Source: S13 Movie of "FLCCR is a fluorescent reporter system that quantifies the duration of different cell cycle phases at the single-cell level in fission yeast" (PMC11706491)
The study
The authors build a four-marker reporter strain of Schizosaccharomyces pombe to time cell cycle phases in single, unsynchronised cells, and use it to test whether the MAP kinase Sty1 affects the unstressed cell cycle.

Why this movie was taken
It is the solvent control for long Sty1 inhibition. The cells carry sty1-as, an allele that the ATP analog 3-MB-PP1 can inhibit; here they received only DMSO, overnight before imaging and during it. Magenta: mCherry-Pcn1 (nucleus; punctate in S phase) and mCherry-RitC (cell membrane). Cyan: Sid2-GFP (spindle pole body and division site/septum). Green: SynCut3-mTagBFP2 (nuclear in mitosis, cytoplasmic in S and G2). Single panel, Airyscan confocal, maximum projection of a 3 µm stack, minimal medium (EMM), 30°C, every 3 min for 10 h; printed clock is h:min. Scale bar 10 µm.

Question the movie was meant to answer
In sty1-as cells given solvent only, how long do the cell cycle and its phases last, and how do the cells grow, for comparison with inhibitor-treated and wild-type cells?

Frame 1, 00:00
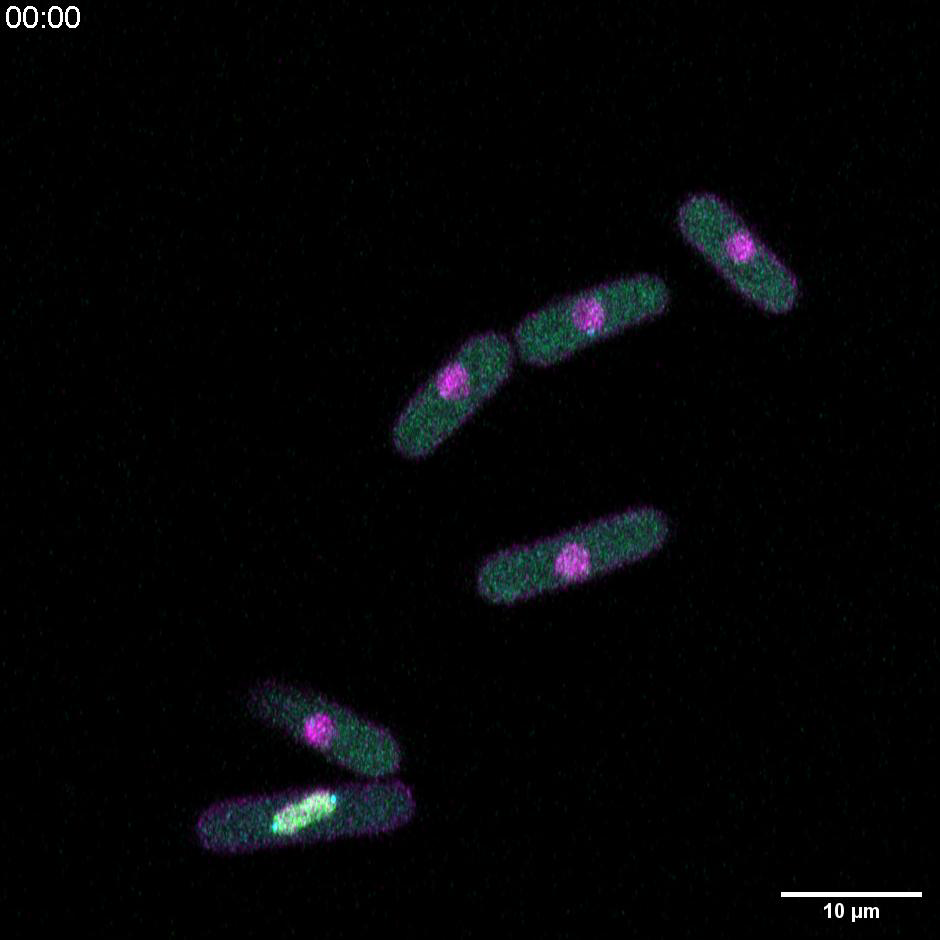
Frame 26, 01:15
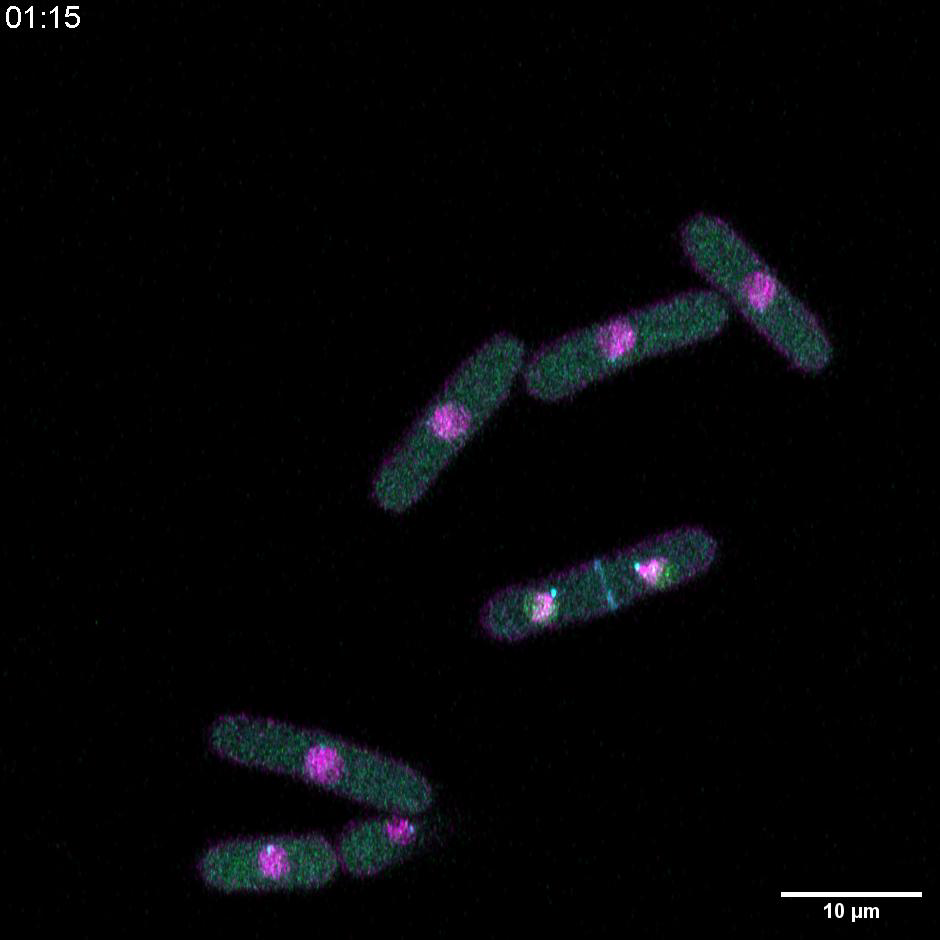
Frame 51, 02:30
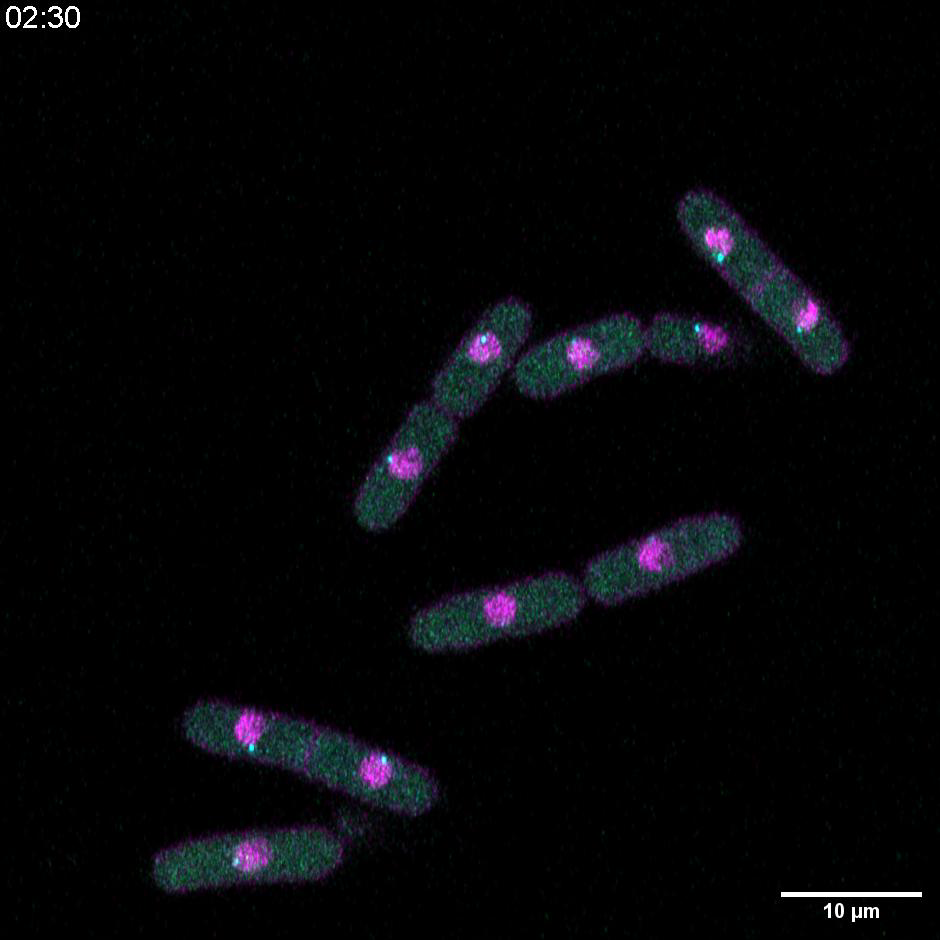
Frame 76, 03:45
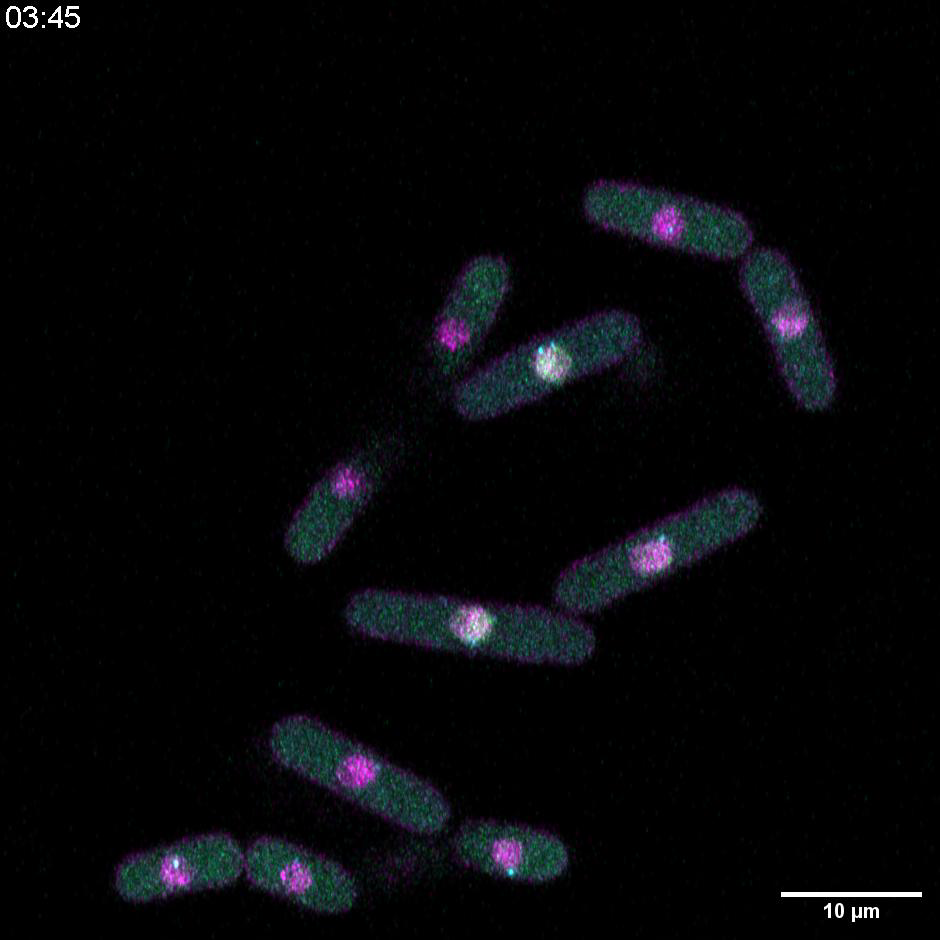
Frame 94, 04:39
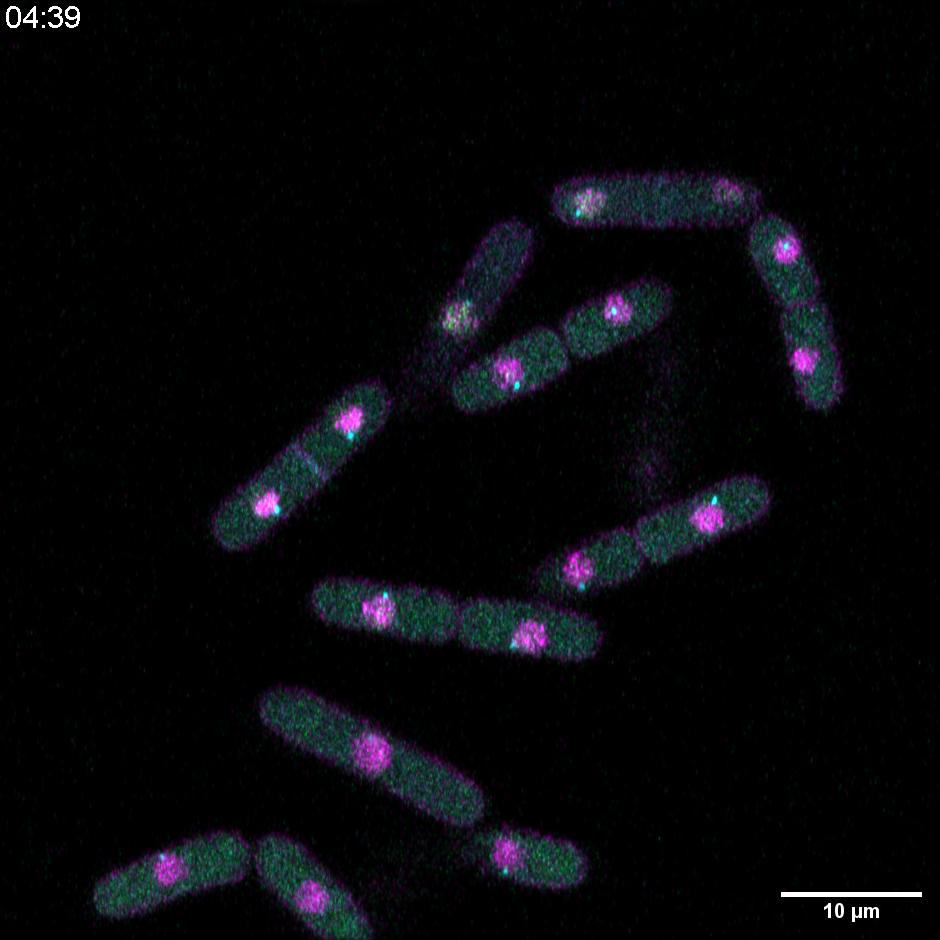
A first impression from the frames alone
Partial nuclear SynCut3 can hold at an intermediate level for about half an hour before the mitotic jump. Seen in frames: the isolated cell's nucleus is pale with SynCut3 at 00:15 and similar at 00:33 while the cell still lengthens, then bright at 00:51 with a depleted cytoplasm. The bottom-left cell is also partial at 05:42 before being bright at 06:00, whereas the notes give its daughter about 9 min for the same rise. Inference: mitotic commitment may have a metastable intermediate whose duration varies, rather than one smooth rise. If so, the choice of nuclear/cytoplasmic threshold would shift the measured G2/M boundary in some cells by up to half an hour.

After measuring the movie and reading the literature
Some yeast cells pause partway into mitosis
In 2 of 46 cell divisions measured in this movie, a marker that enters the fission yeast nucleus as the mitotic kinase switches on rose partway, stayed level for about half an hour and then jumped, while most cells showed a single short rise; why those two paused was not tested.

SynCut3 moves from cytoplasm into nucleus as mitotic CDK activity rises. The first reader proposed that this filling can stop partway for half an hour. It can: 2 of 46 mitoses in this movie show it. Why was not tested, because no CDK regulator was imaged.

In the isolated cell the nuclear signal rose from 57 to 81, stayed at 80-86 for about thirty minutes, then reached 172 in three frames. The cytoplasm lost a little reporter, held, then lost most of the rest. Nuclear mCherry and area were steady, neighbouring interphase nuclei did not change, and a two-step curve fitted far better than a single rise. A second cell, not named by the first reader, held for about 27 minutes nine hours later. The bottom-left cell is a slow ramp, not a hold.

Several results narrow the claim. Median dwell at intermediate level is six minutes, so two-step entry is not general. S13 is not unusual at the 20% level: wild-type DMSO cells have 3 of 49 long dwells. Only above 30% is S13 distinct from wild type (2/46 against 0/87), and the isolated cell passes that line only if its unseen baseline was near 40 rather than its frame-1 value of 57. The cell lengthened through the hold, but also during the jump, so growth does not prove that it was still in G2.

The most useful comparison is cdc25-22, where the switch into mitosis is impaired. All 10 usable events dwelt at least 15 minutes, though only 3 were flat. Inhibited sty1-as cells were between (10 of 21), and the drug in wild type was not different (3 of 28). My capped baseline may exaggerate the mutant values, and each condition is one movie of related cells. Delay of the Cdc25/Wee1 switch is therefore the leading explanation, at about even odds, not a demonstrated cause. Stress at the start of imaging could explain the isolated cell but not easily the second one.

The paper averages cells aligned to peak, which hides single holds, and calls mitosis at twice baseline. The isolated cell's hold lies on that line if baseline is 40, but clearly below it if baseline is 57. A shift of half an hour is thus possible for one cell and was not measured by the paper's own procedure; the corresponding lead was usually a few minutes.

The nearest work opened, PMC12310531, already describes a gradual then rapid SynCut3 rise. What remains new is a flat hold in rare single cells: an ordinary tail or a real intermediate state, which this movie cannot tell apart.

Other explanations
1. Focus or z-drift. FOR: 3 um projection. AGAINST: steady mCherry and area, cytoplasm falls and holds too, neighbours flat. About 3%.

2. A slow smooth rise that looks stepped. FOR: correct for most cells and for the bottom-left cell. AGAINST, for the isolated cell: BIC 39 against 87-88; for both: null 0.27%. The null assumes 3% noise and the S1 median shape, and 192 traces were searched. About 7%.

3. Transient delay from plating or the onset of imaging light, possibly through Sty1-Srk1 inhibition of Cdc25 (PMC9663701, abstract only). FOR: the isolated cell holds from the first 15 min. AGAINST: the second hold is nine hours in, and few other early mitoses dwell: 15, 3, 3, 9 min in S13 and 3, 3, 12, 6 in S1; though 96 min in one cdc25-22 event. About 20%, isolated cell only; no unlit control exists.

4. A metastable intermediate CDK state. FOR: flat level, sharp exit. AGAINST: 2/46 in S13 and 0/87 at the higher level in S1+S11; one sensor cannot test it. About 12%.

5. Change in SynCut3 transport or phosphatase without a CDK plateau. Untestable here; remainder.

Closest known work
NEAREST, opened in passages: PMC12310531 (Nature 2025). SAME: SynCut3 as cytoplasmic CDK sensor, gradual rise in G2 then a rapid rise, nucleus 5-10 min before cytoplasm; a nuclear sensor loses the rapid switch in cdc25-22 at 36C. LEFT AS NEW: only a flat hold of about 30 min in rare single cells, which the passages read do not describe.

PMC8248981 (eLife 2021; opened in passages). SAME: synCut3 origin, single-cell Cut3 traces aligned to peak, on/off bistability dependent on tyrosine phosphorylation, slower and more variable mitotic progress in the AF mutant. DIFFERENT: no intermediate hold in the text read; its trace figure 1i was not viewed and could contain one.

PMC12440626 (opened in passages): Cdc13 export at mitotic entry; no SynCut3 hold in the returned text.

PMC12008674 (abstract only): gradual CDK1 activation in G2. PMC9663701 (abstract only): Sty1-Srk1 inhibits Cdc25.

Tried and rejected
A check followed the wrong cell and was discarded. A check returned nothing. A check crashed at its second movie; its length-dwell correlation (rho 0.91, n=7) vanished with more cells (rho -0.13, n=16; rho 0.04, n=40; pooled six movies rho 0.11, n=62), so size as the cause is unsupported. The null failed in a check and was rerun in a check. Continued growth as proof of G2 is withdrawn: length also rose during the jump. Drug alone does not lengthen dwell (p=0.52). S13 does not differ from S1 or S11 in dwell (p=0.61, 0.44). Not run: recomputing dwell without the baseline cap of 45, and with the isolated cell's baseline at 57 (hand arithmetic only). No calls remain.

